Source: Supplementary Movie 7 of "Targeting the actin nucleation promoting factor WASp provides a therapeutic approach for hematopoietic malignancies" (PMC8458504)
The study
WASp promotes actin nucleation and is made only in blood-lineage cells. The authors test a compound, SMC #13, chosen by computer screening to bind WASp, on malignant blood cells and on healthy donors' blood cells, resting or activated.

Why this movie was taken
It is the vehicle control for the activated healthy cells; companion movies show resting cells and compound-treated cells. Peripheral blood mononuclear cells (PBMCs) from healthy donors were activated with PMA and ionomycin, given vehicle (DMSO) only, and placed on a coverslip coated with ICAM-1 and SDF-1α. They were left about 30 min to settle before filming. Single panel, transmitted light (DIC), ×20 objective, no fluorescent marker. One image every 5 s for 20 min; printed clock 00:00 to 20:00 (min:s). Coloured lines are automatic TrackMate tracks, one per tracked cell; what the colours encode is not stated. Scale bar 20 µm.

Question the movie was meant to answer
Do activated PBMCs given vehicle only change position on this surface over 20 min, and if so how far and along what paths?

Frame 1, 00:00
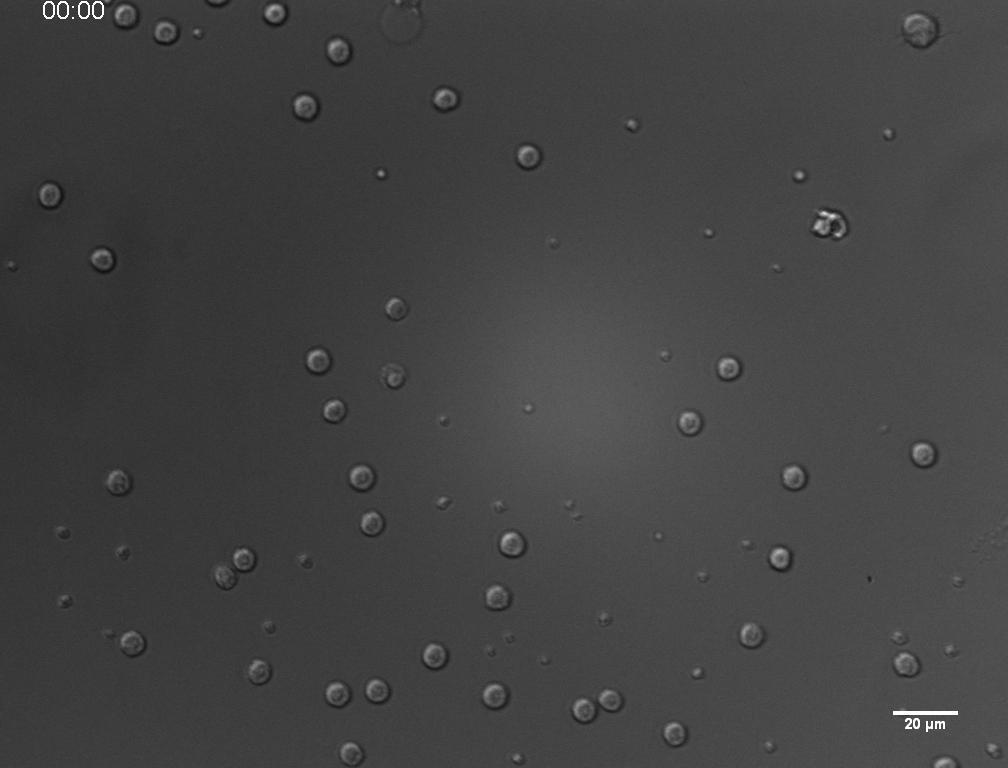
These are healthy donors' PBMCs, mainly lymphocytes with some monocytes, resting on a surface that offers both a foothold and a cue to move. ICAM-1 binds the integrin LFA-1, and SDF-1α signals through CXCR4 to Rac and Cdc42. Cdc42 opens WASp, which switches on Arp2/3 to build the branched actin that helps push out a leading edge, while myosin retracts the rear. PMA stimulates PKC and ionomycin raises calcium, together mimicking antigen-receptor signalling. In other work this strengthens LFA-1 adhesion, but sustained calcium can also halt lymphocytes and PMA can remove CXCR4 from the surface, so activation need not mean migration. With only DMSO present, WASp is not inhibited, and the movie sets the baseline motility for the compound.

After about 30 min of settling, most cells are still round, about 8 µm across, well separated, and without a clear lamellipodium or trailing uropod, so few look polarized for crawling. One larger cell, probably a monocyte or activated blast, extends fine processes that suggest active actin and surface contact. The scattered bodies of 2–4 µm are probably platelets or cell fragments, and a pale, flat disc may be a spread or dead cell. Adhesion strength and movement cannot be judged from one frame.

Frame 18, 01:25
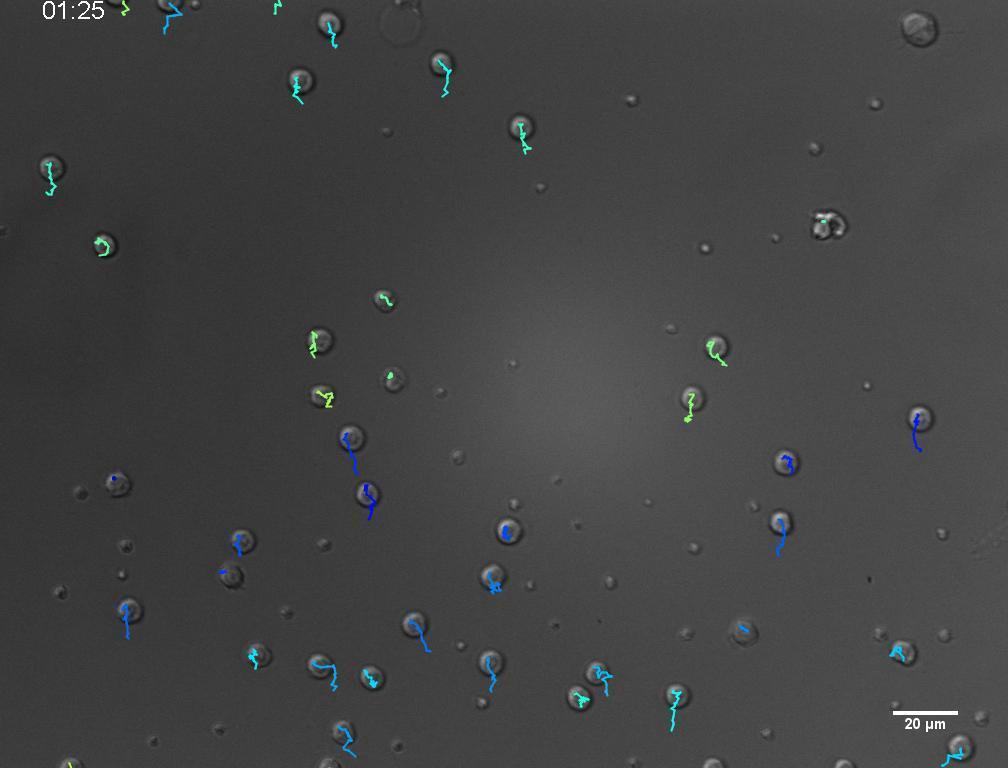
Most of these lymphocytes are probably being carried rather than crawling. Many shift up to about 10 µm in 85 s, nearly all the same way, yet they stay round, with no visible leading edge or uropod. A uniform SDF-1α coat should give cells no shared direction, and several of the small bodies, which have no crawling machinery, drift the same way. Slow flow in the medium would explain this, with thermal jitter probably adding the zigzags. Stage drift would not, because the large cell with processes, the pale disc and a few round cells hold their places.

Those stationary round cells are probably anchored, perhaps through LFA-1 on ICAM-1, while their neighbours appear weakly held, despite PMA's expected boost to integrin adhesion. One lower cell now looks broader and fainter and may be starting to spread, though focus could contribute. So the track lengths so far cannot be read as WASp-driven motility; weak active movement remains possible beneath the drift.

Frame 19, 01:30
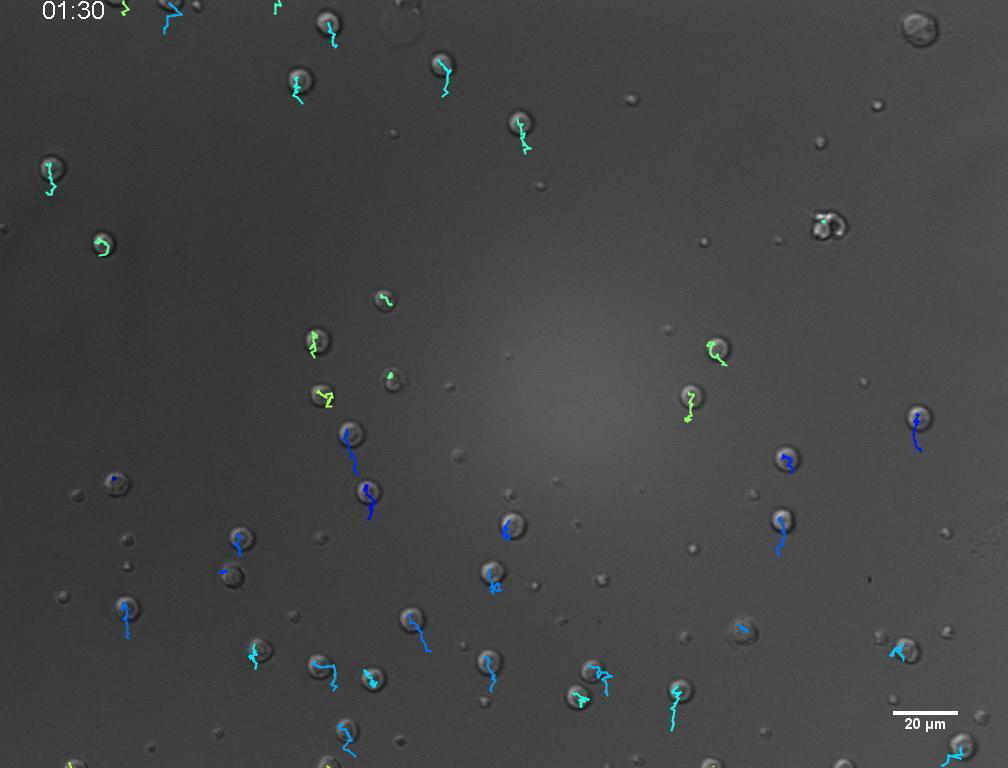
Over these 5 s the lymphocytes are probably still being jostled and carried rather than crawling. Most step only about 0.3-1.3 µm, typically 0.7 µm, more often along the earlier drift than against it, but some go sideways and neighbours differ. None of the round cells forms a leading edge or uropod. Activated human T cells on ICAM-1 average about 5-6 µm per minute (PMC3428288), so a crawling cell would cover about half a micrometre in this time and step size alone cannot settle the matter.

The small bodies are more telling: they shift up to about 2-3 µm in mixed directions. Thermal motion should move an unattached 8 µm cell by roughly 1 µm in 5 s and a smaller particle further, which fits both groups. It also suggests that many cells lack firm LFA-1 contact with ICAM-1, though weak tethers remain possible.

The large cell with processes, the pale disc and the broad, faint lower cell stay put, consistent with attachment. The faint cell shows no further spreading in this step.

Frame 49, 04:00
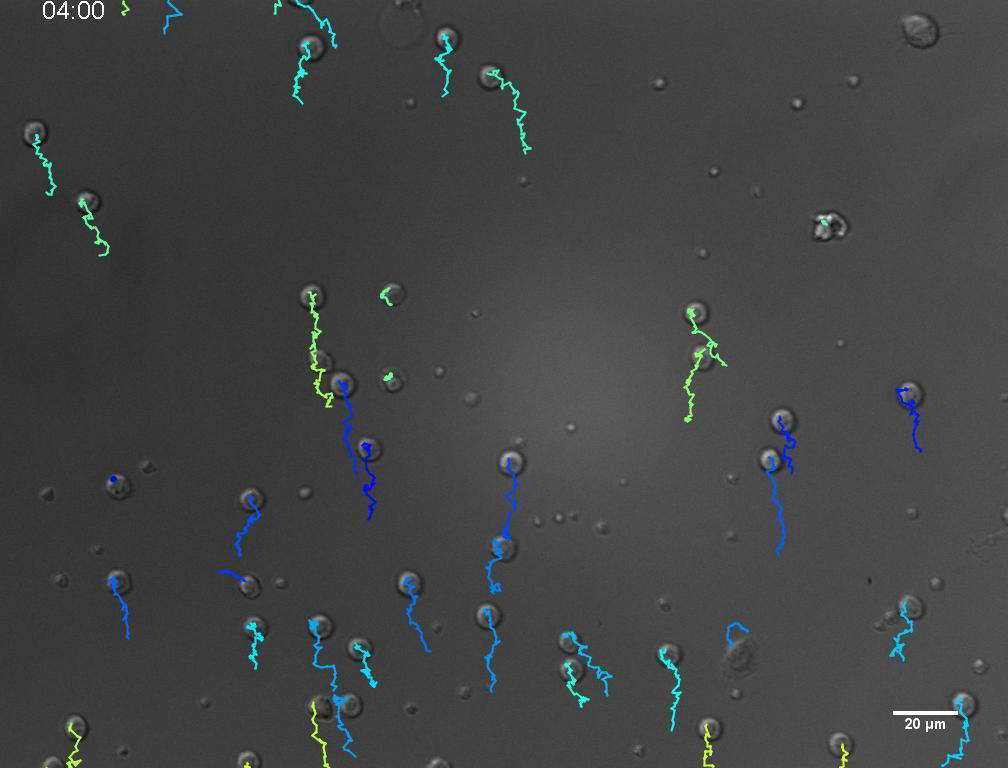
One lymphocyte has now switched on an actin-driven front while most of its neighbours are still carried. The faint lower cell, which held its place until 01:30, spreads from about 8 to roughly 13 µm and pushes out a thin, ruffled lamella from about 01:50. The lamella leads as the cell goes sideways and then about 6 µm against the drift, so this is crawling: flow could neither make that front nor drive the cell that way. T cells on ICAM-1 can crawl upstream through LFA-1 (PMC10651737), although flow here is slow and need not be what guides it.

Most other cells shift about 7-17 µm over 150 s, roughly 3-7 µm per minute, in the earlier shared direction. That overlaps lymphocyte crawling speed, but they stay round, without a clear front or uropod, and many small bodies drift the same way at similar rates. Weak, repeatedly broken LFA-1 tethers could contribute to the speed differences.

A round-to-oval cell toward the lower left moves about 7 µm sideways and slightly against the drift along a smooth path, probably also under its own traction. The large cell, the granular cluster and two round cells barely move, consistent with firm attachment.

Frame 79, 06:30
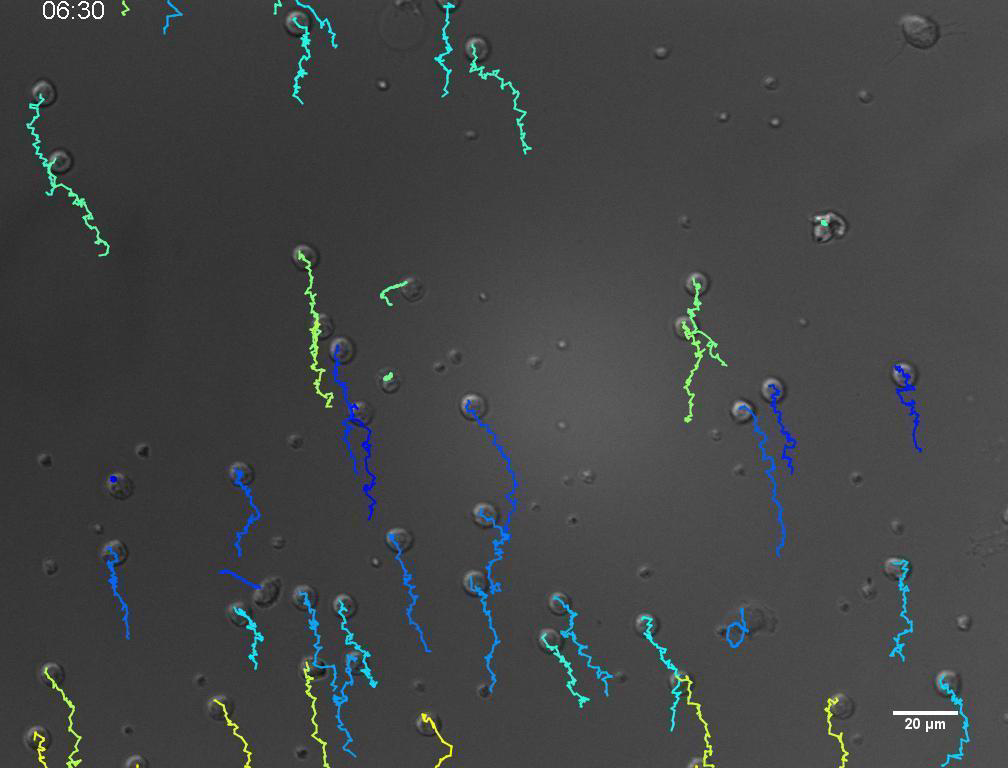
A few of these activated lymphocytes grip the surface and crawl, while most are probably still carried by flow. The flattened lower cell rebuilds its front: the ruffled lamella swings around its margin as the cell turns, and by 06:30 it has a broad front opposite a knobbed trailing tail, the clearest polarity so far. It turns back and covers about 11 µm net, closing a small loop. Actin probably pushes this front while myosin draws in the tail, with LFA-1 on ICAM-1 giving traction, though DIC cannot show these molecules.

The pear-shaped cell toward the lower left continues about 5-6 µm across the drift on its earlier heading and becomes elongated. A cell in the upper middle that I had counted as anchored moves about 5-6 µm sideways while becoming broader and fainter, so it is probably spreading and starting to crawl. Both follow smooth paths, unlike the thermal zigzags of the carried cells. Such differing headings suit self-driven movement on a uniform SDF-1α coat.

The other cells stay round and shift mostly 8-20 µm along the shared drift. Two round cells, the granular cluster and the large cell remain anchored.

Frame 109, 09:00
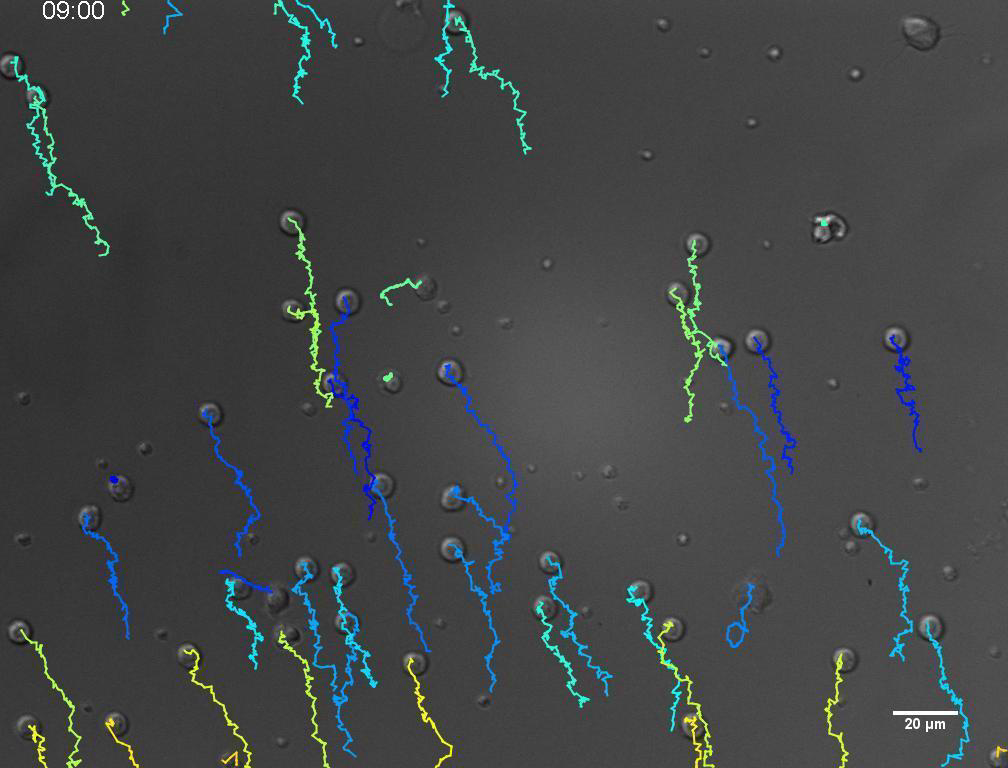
The crawling cells remain a small minority, and the pear-shaped one slows and reorganizes its shape. It keeps its heading across the drift but covers only about 3-4 µm, less than before. It rounds up at about 07:30-08:00, when it comes against a round neighbour, and by 09:00 has lengthened again, now at right angles to its path. Its front may be pushing less strongly, perhaps because activation-driven calcium restrains motility; contact as the cause is a guess.

The faint upper cell continues sideways by about 4-5 µm. The flattened lower cell leaves its loop and moves about 6-8 µm with the drift, so its direction no longer separates crawling from flow. Its thin, spread margin and smooth path still indicate traction: surface contact should damp the thermal zigzags seen in the round cells' paths.

Those round cells shift about 8-20 µm along the shared drift, with no clear front or uropod, so they are probably still carried while weakly attached. The two anchored round cells, granular cluster and large cell hold their places.

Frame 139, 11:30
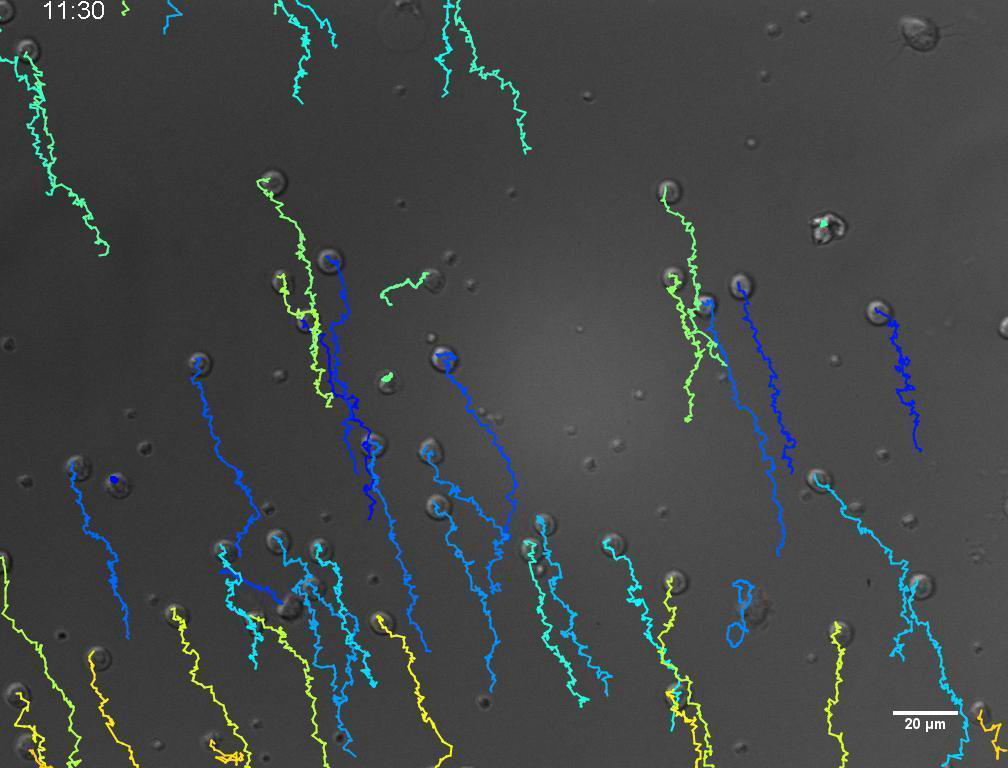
The few adherent lymphocytes keep crawling on their own headings while most of their neighbours are probably still swept along. The pear-shaped cell advances another 4-5 µm across the drift with an irregular outline, so its earlier rounding looks more like a pause than lasting loss of polarity, and a steady calcium-induced stop is less likely. The faint upper cell adds about 4 µm, mostly sideways. The flattened lower cell turns again and backs about 3-4 µm against the drift, which flow cannot explain.

The round cells mostly shift 9-20 µm the shared way without a visible front. One that lay beside the pear-shaped cell stalls, then slips sideways around it, as a carried cell would around an attached obstacle. Another, in the middle, almost stops advancing from about 09:50 yet still jitters sideways by about 3 µm, probably caught on a loose tether, perhaps LFA-1 on ICAM-1, without spreading. The two anchored round cells, the granular cluster and the large cell stay put.

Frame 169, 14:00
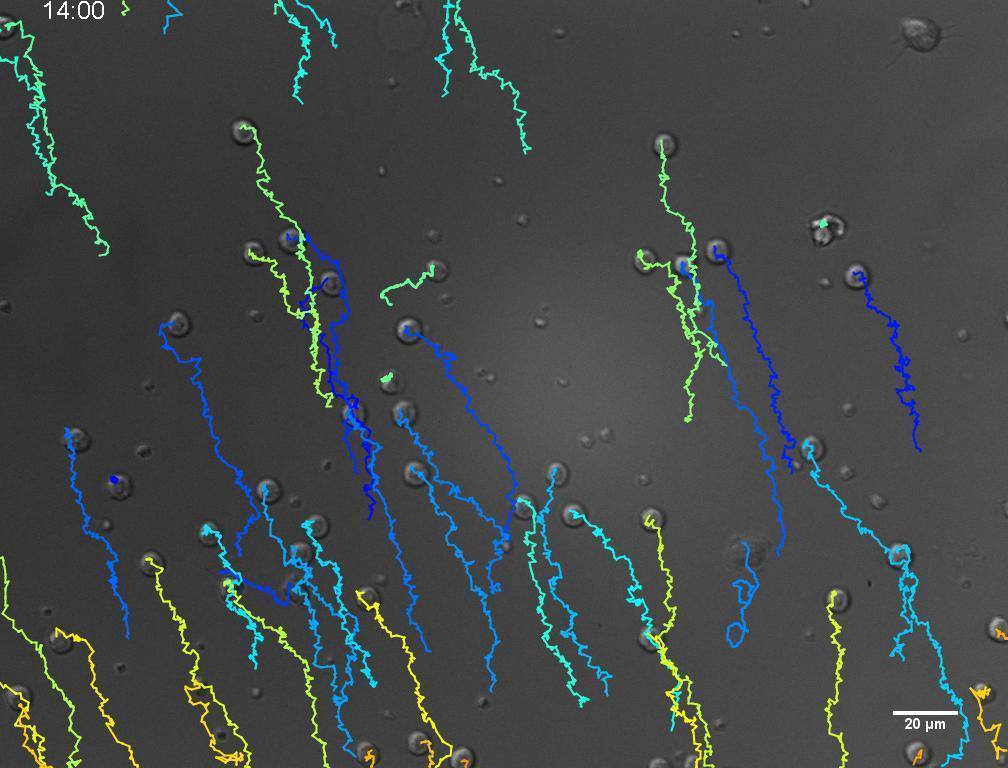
Grip on this surface looks reversible. The round lymphocyte in the middle stays stalled until about 12:20, then breaks away and covers roughly 13 µm, partly with the drift and partly across it. It never spreads or polarizes, so a loose tether, perhaps LFA-1 on ICAM-1, probably let go under flow. Most other round cells still shift about 7-20 µm the shared way and more arrive from the upstream edge; several veer sideways by about 10 µm and some swing partly back, as weakly held cells can.

The pear-shaped lymphocyte turns. From about 12:45 it flattens, becoming broad and faint beside a round neighbour, and moves about 5-7 µm mostly with the drift. A cell losing its hold should round up and start to jitter; this one does the opposite, so it has probably spread and redirected its protrusion. The flattened lower cell, which had backed up, reverses and covers roughly 15-17 µm with the drift; it stays broad on a smooth path, so traction remains likely, perhaps helped by flow. The faint upper cell adds only about 3 µm and by 14:00 is becoming rounder and more contrasted, so it may be loosening its contact. The two anchored round cells, granular cluster and large cell hold their places.

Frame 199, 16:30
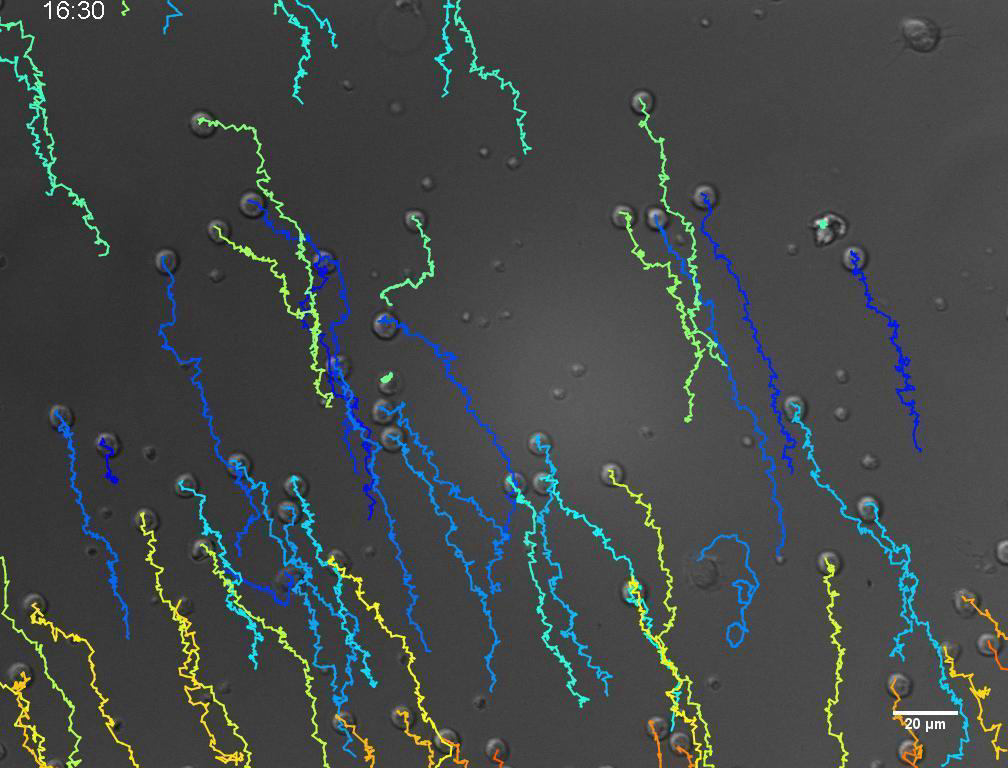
Two attached cells let go of the surface, while the flattened cell gives the clearest self-driven turn yet. A round lymphocyte at lower left, anchored for the whole movie, begins to move at about 15:00 and travels roughly 14 µm with the drift without spreading or polarizing. Its hold, perhaps LFA-1 on ICAM-1, probably gave way rather than the cell starting to crawl. The upper cell that had crawled sideways gains about 17 µm, now mostly with the drift; it is round again and its smooth path turns into the zigzag typical of the carried cells. It has probably withdrawn its spread contact and been swept off.

The flattened lower cell arcs smoothly across the drift and then partly against it, over nearly 20 µm, keeping a thin margin. Flow cannot steer that path, so actin-driven protrusion with traction is likely. The formerly pear-shaped cell stays flat and shifts only about 3 µm, so it keeps its hold. Other round cells move about 6-20 µm, some veering sideways, and the middle cell that had broken away slows again. The remaining anchored round cell, granular cluster and large cell stay put.

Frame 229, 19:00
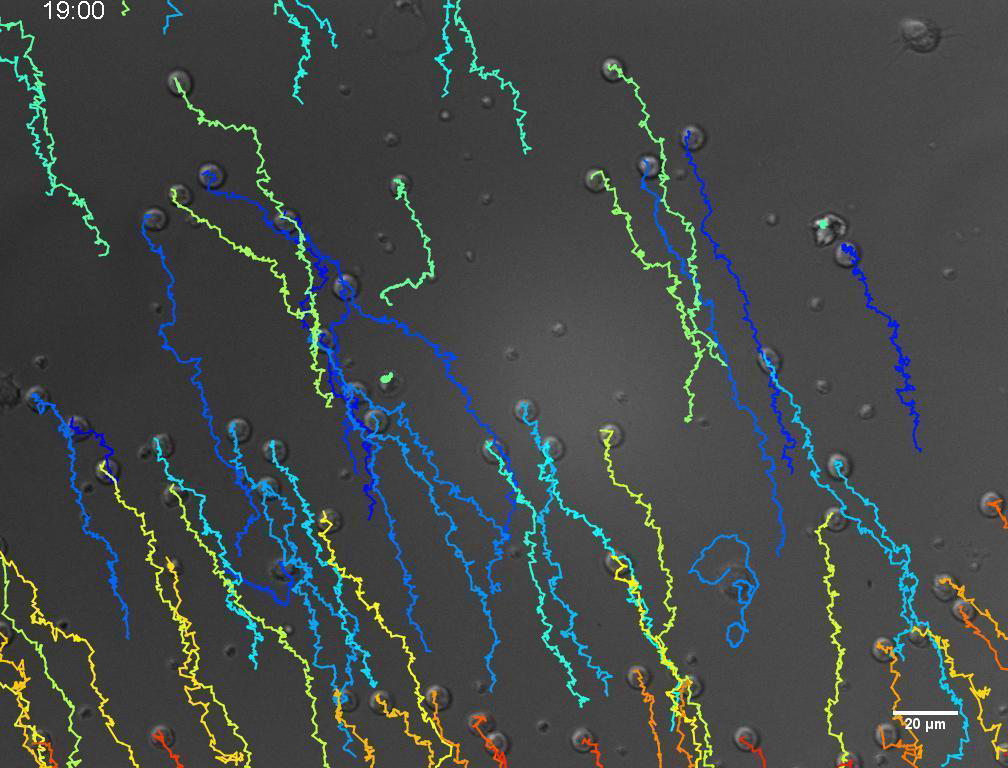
The flattened lower lymphocyte keeps steering itself, and a second spread cell appears, while most of their round neighbours are probably still carried. The flattened cell ends its arc at about 17:00, swings round, and comes back across the drift over roughly 12-15 µm of path. Its ruffled margin shifts to the new side as it turns, pointing to protrusion being rebuilt there, probably by branched actin with integrin grip, although DIC cannot show WASp's part. From about 18:15 a broad, textured cell pushes into view at one edge, advancing about 5 µm across the drift behind a thin, pointed margin; it is probably another crawling leukocyte.

The round cells shift about 7-19 µm, mostly the shared way, and still show no front or uropod. One comes up against the granular cluster in its path and advances only about 3 µm, so the attached body is probably blocking or holding it. The lower-left cell that broke free slips about 11 µm, much of it before 17:30, then slows, suggesting partial re-tethering. The upper cell that lost its grip drifts another 12 µm. The formerly pear-shaped cell, still flat, creeps about 4 µm. The remaining anchored round cell, the cluster and the large cell barely move.

